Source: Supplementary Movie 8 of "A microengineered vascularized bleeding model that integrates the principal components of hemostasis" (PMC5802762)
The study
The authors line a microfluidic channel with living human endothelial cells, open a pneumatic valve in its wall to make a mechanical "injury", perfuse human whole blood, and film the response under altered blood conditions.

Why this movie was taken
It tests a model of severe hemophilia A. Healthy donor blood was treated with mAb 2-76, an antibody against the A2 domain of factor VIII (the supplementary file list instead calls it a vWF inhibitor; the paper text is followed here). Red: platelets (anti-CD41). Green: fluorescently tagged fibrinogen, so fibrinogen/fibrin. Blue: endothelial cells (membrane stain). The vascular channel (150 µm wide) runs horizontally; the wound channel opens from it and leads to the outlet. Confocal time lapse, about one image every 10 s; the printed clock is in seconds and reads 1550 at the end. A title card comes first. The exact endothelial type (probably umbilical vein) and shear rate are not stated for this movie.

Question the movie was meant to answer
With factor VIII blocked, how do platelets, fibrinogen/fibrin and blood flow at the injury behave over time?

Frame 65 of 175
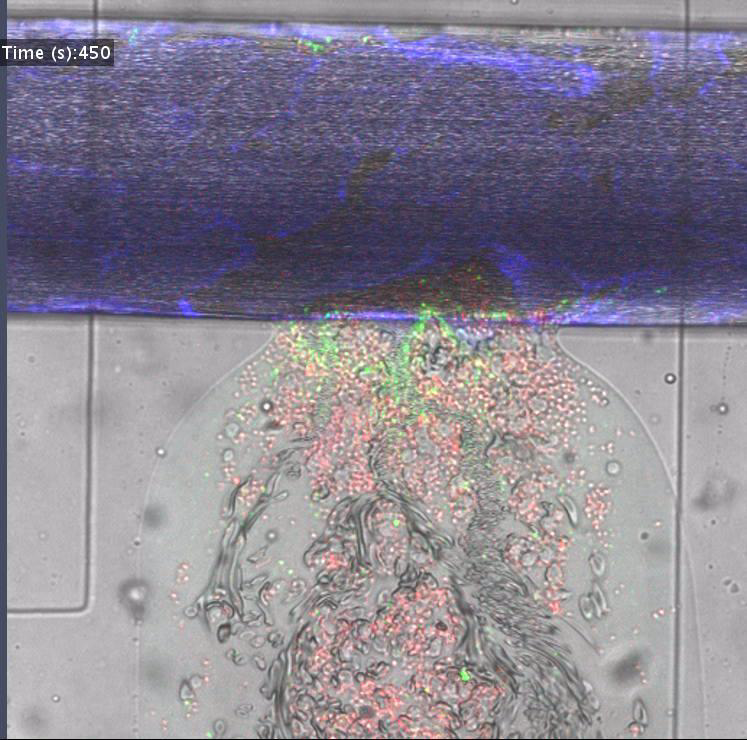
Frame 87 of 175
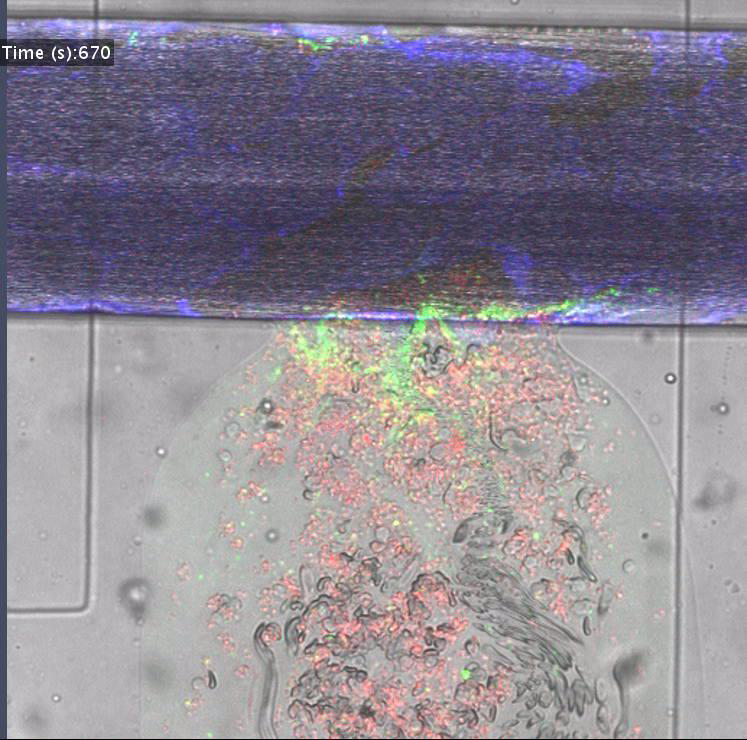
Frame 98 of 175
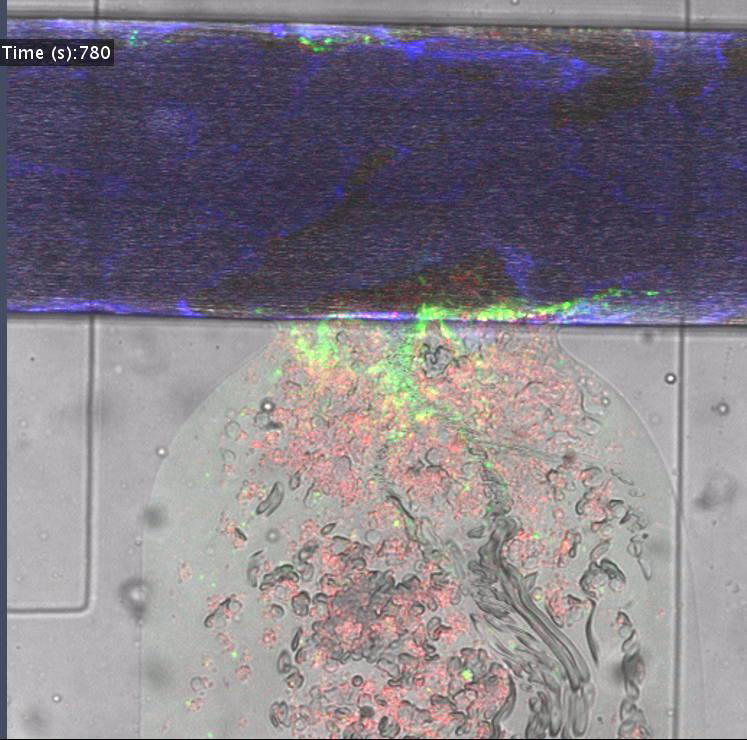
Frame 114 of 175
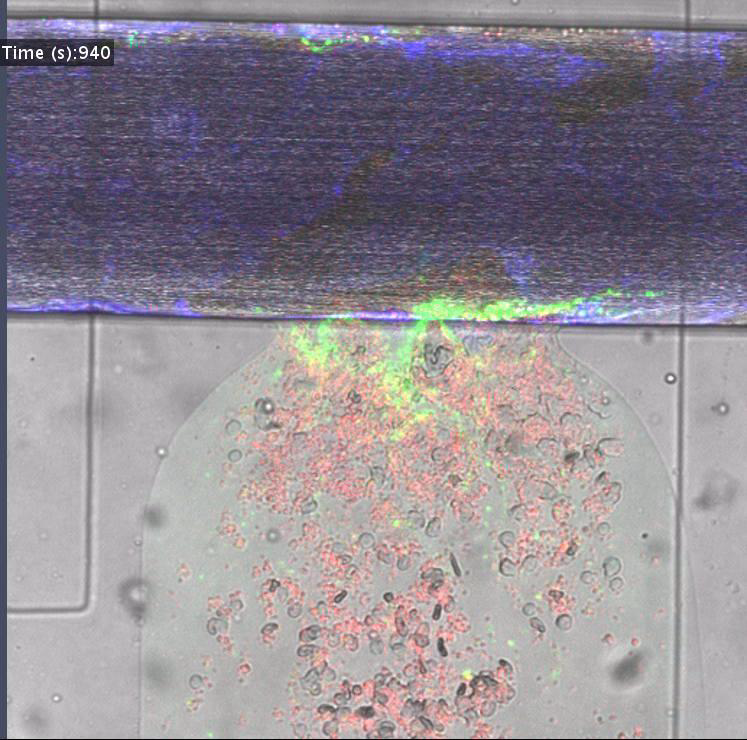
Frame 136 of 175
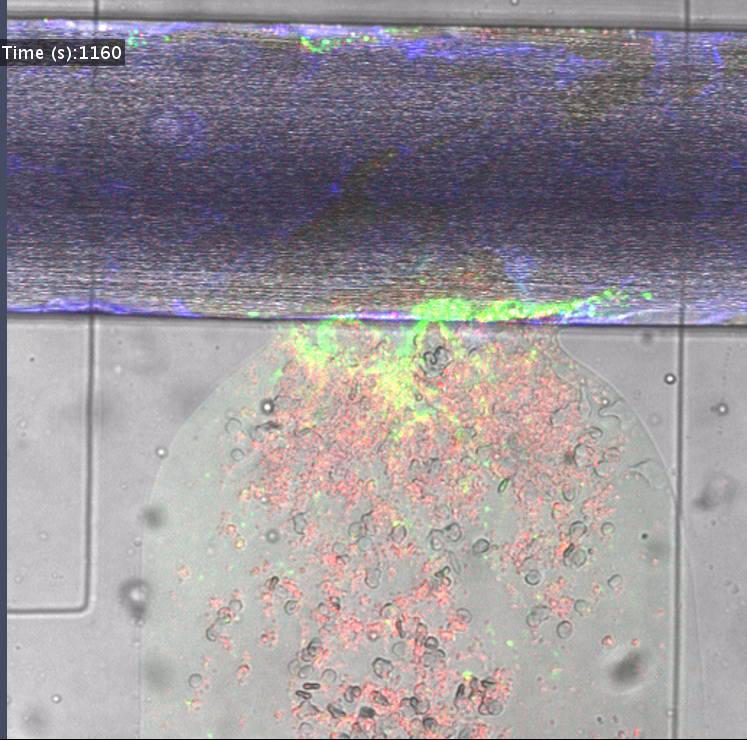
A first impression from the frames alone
The late leak enters where a piece of endothelial membrane lies in the mouth. Frames: a pale membrane-labelled patch lies in the mouth beside the clump from about 250 s and is clearest at 400-600 s, bordered but not covered by the fibrinogen bands. From about 1250-1300 s, leaking cells and a clear cell-sized body that changes shape between views occupy the same place. Known: intact endothelium resists clotting through thrombomodulin, prostacyclin and NO, and a loose membrane sheet gives platelets little matrix. Inference: a dragged-in endothelial flap may be a built-in weak seam, so the rebleed site could be set by wound geometry and not only by factor VIII blockade.

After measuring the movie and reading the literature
Late leak opens beside the endothelial flap
In one film of blood with factor VIII blocked, the late re-bleed started about 20 micrometres beside a torn piece of vessel lining rather than in it, and across the film leaks met such pieces no more often than chance.

The first reader proposed that, with factor VIII blocked, the late re-bleed enters where a piece of endothelial membrane hangs in the wound mouth, and that the piece is a clot-resistant seam. Two limits come first: there is one late episode in one movie, and one imaging plane, so depth and cause are untestable.

The membrane piece is real. It hangs just right of the persistent clump, is already there at 20 s, and is the largest of three. It stays poor in fibrinogen. The late leak and its shape-changing clear body are also real.

The coincidence is not supported. I mapped motion as frame-to-frame change, which also recovers the visible channel at 750-830 s. Motion returns at about 1200-1230 s beside the piece, centred about 21 um from its centre, while the piece stays at baseline in 4 of 4 frame pairs. A focus jump follows at frames 145-146, so only earlier frames define onset. Later, blood also re-enters left of the clump. In late windows the flow peak lies on a membrane piece in 0 of 4 cases, or 1 of 4 with a looser threshold, where pieces cover 19-26% of the mouth; no window shows association.

Some measurements go the other way. The onset zone overlaps the third, smaller piece; one late peak sits on the named piece's margin; earlier flow ran over or beside the piece, and the last channel before closure overlapped the small left piece. Injured cells lose membrane stain, so unlabelled ground may still hold membrane. A seam at a flap's edge is therefore not excluded.

In other movies, flow avoids pieces in healthy blood (0 of 3 windows), while hemophilia blood gives 2 of 4 or 0 of 2 depending on the map used, neither significant. No re-bleed starting at a remnant was available to count.

The proposed mechanism also fits poorly. In one run, hanging endothelial pieces bound roughly five to eight times more annexin V than distant intact endothelium, and the paper shows fibrin on detached membrane. Torn lining here looks damaged and procoagulant. Whether this piece was so is untested.

What remains is the paper's own result: without factor VIII the plug lacks fibrin and re-bleeds. Why it reopened here is unknown. Fibrin poverty alone does not predict it: the bare piece did not leak first, and the left entry reopened where fibrinogen was strongest. Leaks between platelet columns or at the clot-wound interface are known possibilities. I score this low.

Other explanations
These are not all mutually exclusive.
1) Flap as a clot-resistant weak seam (first reader), ~5%. For: patch fibrinogen-poor; flow there at frames 55-75. Against: baseline movement on it at leak onset (4 of 4 pairs); hanging endothelium here is annexin V positive and collects fibrin; platelet signal on the patch rises from 7 to 20.
2) Leak along the EDGE between a flap and the plug, ~10%. For: onset zone reaches x 487 and overlaps the third patch (530-554); peak at x=489 in frames 163-175. Against: largest early rise is at x 510-530; with three patches an edge is always near; overlap no better than chance (p=0.37-0.43 at onset).
3) Flap and leak at different depths, or stain-depleted membrane in the 'gap': cannot be excluded with one plane and one dye.
4) Focus jump makes an apparent leak, ~3%: the jump is real at 145->146, but movement begins at frame 140 and red cells stream downstream afterwards.
5) Pressure change or operator action as a contributing cause, ~15%: two entries and a focus change within about 130 s; pressure is not recorded.

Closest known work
Nearest: PMC5802762 (opened; source): same device, same re-bleeding, detached endothelium as a prothrombotic surface; differs only in not mapping the entry. What is left as new is one descriptive detail from one movie: re-bleed onset ~21 um from the nearest large membrane piece, plus a second entry.
PMC7675984 (opened, passages): in rat femoral artery, 51% of re-bleeds are adhesive failures at the clot-wound interface; bulk clots, no flaps or factor VIII blockade.
PMC8445961 (opened, passages): puncture plugs built from platelet columns with open vaults between; mouse vein, electron microscopy.
PMC10231982 (opened, passages): commentary that injured endothelium exposes phosphatidylserine and drives fibrin independently of platelets.
PMC9412763 (opened, passages): a microvascular bleeding model with fibrin on injured cells; no re-bleed mapping.
Seven searches found no paper linking re-bleed entry to an endothelial flap.

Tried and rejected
Drift, duplicates and focus checked. Raw frame difference after frame 145 as an onset measure rejected because of the focus jump; pre-jump ratios used. Late blue maps of the main movie rejected because added red/green depress blue excess. Flow measure validated on the visible channel at x~395-410 and on the quiet clump. Overlap and correlation tests with circular shifts, two thresholds, Movies 8, 1 and 9: no positive association. My earlier visual statement that Movie 9 flow passes between pieces was tested and withdrawn as a firm claim: it depends on which frames define the pieces. My earlier 'clean gap' description was narrowed: the onset zone overlaps the third patch.

